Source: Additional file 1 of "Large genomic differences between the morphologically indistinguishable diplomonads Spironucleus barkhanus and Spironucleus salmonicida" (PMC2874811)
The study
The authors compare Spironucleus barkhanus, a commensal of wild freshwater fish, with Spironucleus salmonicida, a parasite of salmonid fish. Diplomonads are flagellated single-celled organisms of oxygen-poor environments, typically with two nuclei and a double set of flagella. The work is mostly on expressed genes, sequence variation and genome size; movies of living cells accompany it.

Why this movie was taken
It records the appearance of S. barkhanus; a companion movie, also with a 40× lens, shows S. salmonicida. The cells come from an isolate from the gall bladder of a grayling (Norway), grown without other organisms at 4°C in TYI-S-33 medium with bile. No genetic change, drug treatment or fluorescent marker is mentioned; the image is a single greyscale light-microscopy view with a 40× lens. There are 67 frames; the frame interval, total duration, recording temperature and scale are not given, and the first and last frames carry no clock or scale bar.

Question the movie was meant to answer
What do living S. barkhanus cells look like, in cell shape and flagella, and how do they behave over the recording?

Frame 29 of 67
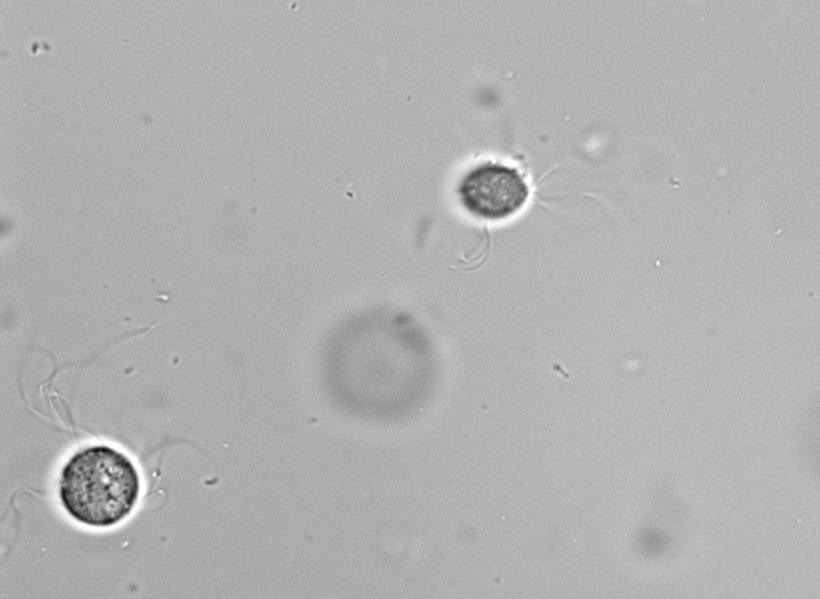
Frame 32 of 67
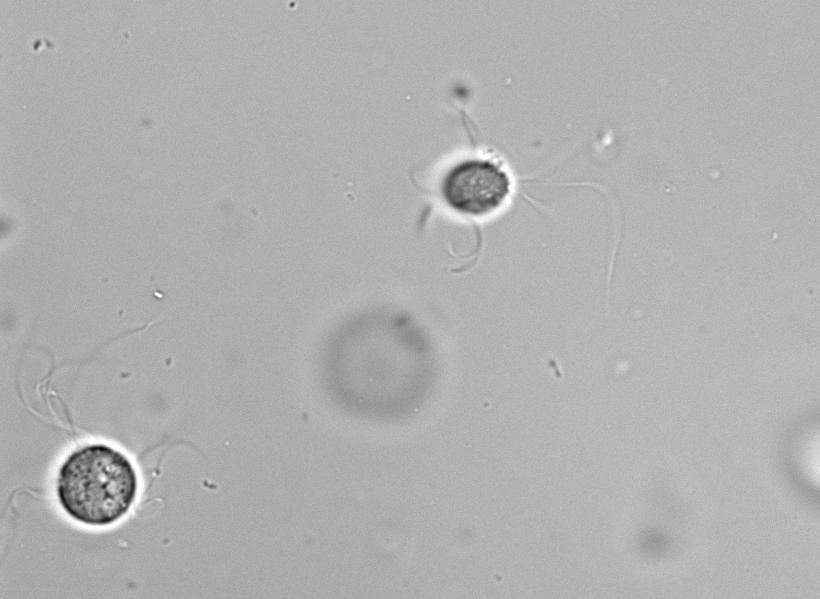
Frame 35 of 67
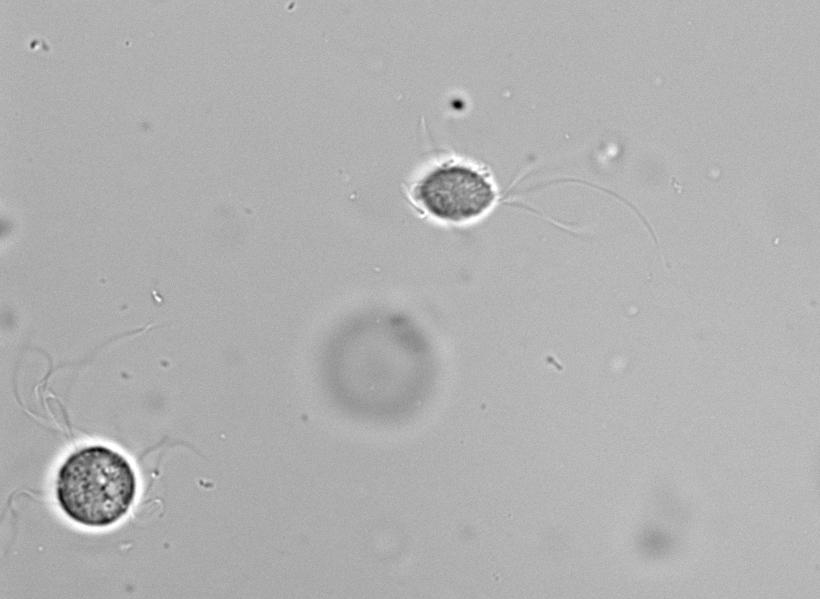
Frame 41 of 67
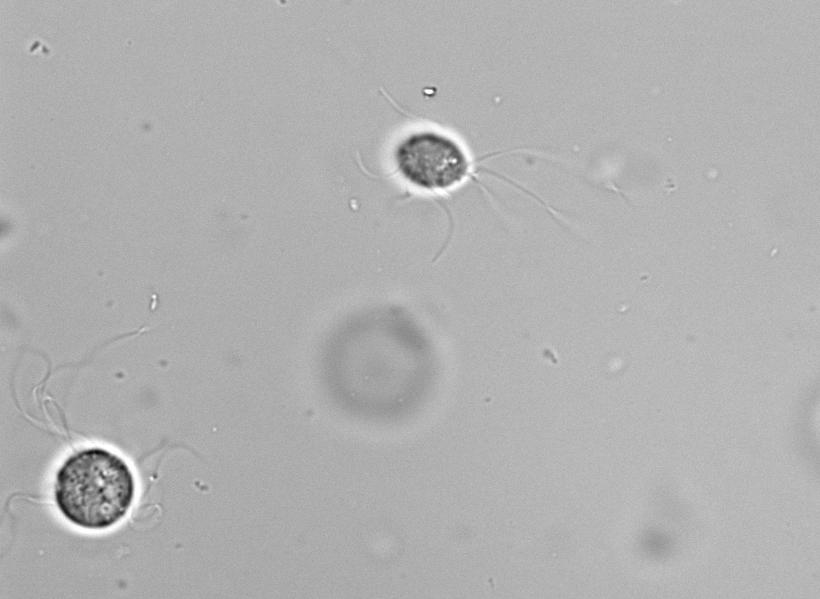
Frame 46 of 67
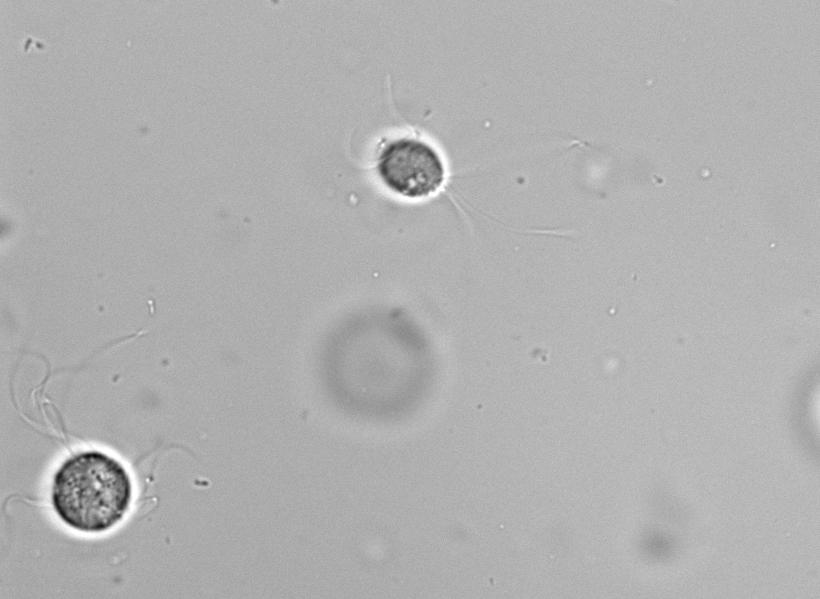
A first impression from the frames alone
A strip of bright surface material crosses the rolling cell and is shed at the rear. Bright beads lie outside the outline on one flank over frames 29-36. Bright granules then lie over the body (38-46), shift across it toward the other rear flank (48-53), and bright material is left behind the narrow pole (55-57). If this is one patch, it links events the notes treat partly separately: the cell makes about half a turn about its long axis in some twenty frames, and its surface load moves toward the rear before peeling off. Diplomonads of this kind have openings near the rear where the recurrent flagella emerge, so rearward clearance of surface material, or release from a flagellar pocket, is possible. Identity between frames is inferred, and the material could be ordinary debris.

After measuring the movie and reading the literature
Debris on a rolling cell, partly shed
In one swimming single-celled fish commensal, bright beads stuck near the tail appear to be carried around by the cell's roll, and one piece then comes off beside a trailing flagellum while a knob stays attached.

One ovoid S. barkhanus cell swims broad end first with beads and a knob on its rear flank. Everything here rests on that cell, about 1.3 turns, and one release. The sequence reported is there: beads outside the upper flank in frames 29-36, over the face in 38-48, outside the lower flank in 49-53, and a streak that separates in 53-58.

Is it one patch? The dark knob, followed outside the outline in 5-31 and 50-67, moves from side to side with a period of 48.5 frames (bootstrap 45-50, R2 0.93). The curve omits the frames of the crossing, yet predicts the beads' transverse position to 4.9 px, which only 2 of 96 trial phases match. The correlation of 0.92 I first stressed proves little, since a straight line in time gives 0.91. Other weaknesses: the first pass predicts the second only moderately (R2 0.55), and a fit to all 67 frames is poor (R2 0.63) because the knob is hidden or overlies the body in 32-49. Rolling remains the best account; identity between frames is inferred.

Does the load move rearward before it goes? The knob does not: one turn later its axial position has changed by -0.3 to +2.2 px on average, according to the lag used. Beads on the face show no trend (-0.11 +/- 0.84 px/frame). Beads outside the outline, however, lie at 19.7, 22.8 and 24.8 px in frames 1-4, 29-36 and 49-53, with most of the rise within 49-53 as the streak lifts. The signal is weak, but it means a small rearward shift cannot be excluded. Large-scale surface transport is not needed.

The release is seen and is partial. The spots form one chain from 54 to 60, with no separate particle waiting there in 53-58. By frame 64 the piece is 119 px from the cell centre, from 55. It moves about 16 px rearward while free objects drift the other way, so something, perhaps flagellar wash, pushes it. The knob is still attached at the end. The cause of release and the nature and source of the material are untested; pocket secretion stays possible but nothing is seen emerging.

It was not seen in the other movies (0 of 3, only one detailed enough). The paper's three figures show no living cells and the passages read say nothing of it. Rolling swimmers are well known; trypanosome surface clearance is a different process. What is left is one example, and a caution that bead motion on a rolling cell can look like surface transport.

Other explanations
1. Rearward movement of material over the membrane before release: against, knob U is unchanged after a turn (n = 12-15 pairs per lag, means -0.3 to +2.2 px) and face slope is -0.11 +/- 0.84 px/frame. For, outside beads go 19.7 to 24.8 px, mainly within 49-53. A slow shift of a few px cannot be excluded. About 0.12.
2. Secretion or release from a flagellar pocket: for, the piece leaves beside the trailing flagella. Against, beads are outside long before (1-4, 29-36) and nothing is seen emerging. Source untested. About 0.08.
3. Granules inside the cell plus unrelated debris: against, beads stand outside on both flanks, the crossing has the knob's phase (2 of 96), and no independent spot was present before the release. About 0.04. The bright rear granularity of 62-67 may be internal or focus and is not counted.
4. Focus or halo artefact: cannot give a separating object. About 0.01.

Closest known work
Nearest opened: PMC7617974 (passages). Chlamydomonas rotates at 1-2 Hz as it swims; helical swimming is called ubiquitous. Same: steady axial rolling of a flagellate. Differs: organism and flagella; no rate in seconds here. Left as new: only one example of rolling, in frames, in S. barkhanus, with attached material and its partial loss.
PMC8377397 (passages opened): trypanosome motility drags antibody-bound surface protein to the posterior flagellar pocket, with clearance in 30-60 s. Same: rear destination. Differs: protein moves along the membrane there; here a lump mostly rides the roll and is lost outside.
PMC3916229 searched inside for posterior, pocket and mucus: no match. PMC3679542 (abstract only): flagellar surface motility, a lead not tested.
Searches found no direct report for Spironucleus or Giardia; closed-access and older work is not covered.

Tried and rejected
First ellipse fits failed in several frames and were replaced; angles were median-filtered. Low-threshold bead centroid diluted by ordinary granules, 3.4 degrees per frame instead of about 7. Kymograph dominated by the halo. Movie 2 spot count uninformative. r = 0.92 dropped as main evidence after the phase test. Sinusoid on all 67 frames poor, R2 0.63. 'No rearward shift' narrowed to the knob after outside beads gave about +5 px. 'Nearly stays put' dropped: the piece moves about 16 px opposite to free drift. A pre-existing blurred particle was looked for in 53-58 and not found. The dark rod on a trailing filament in 65-67 may be a second piece; origin untraced.

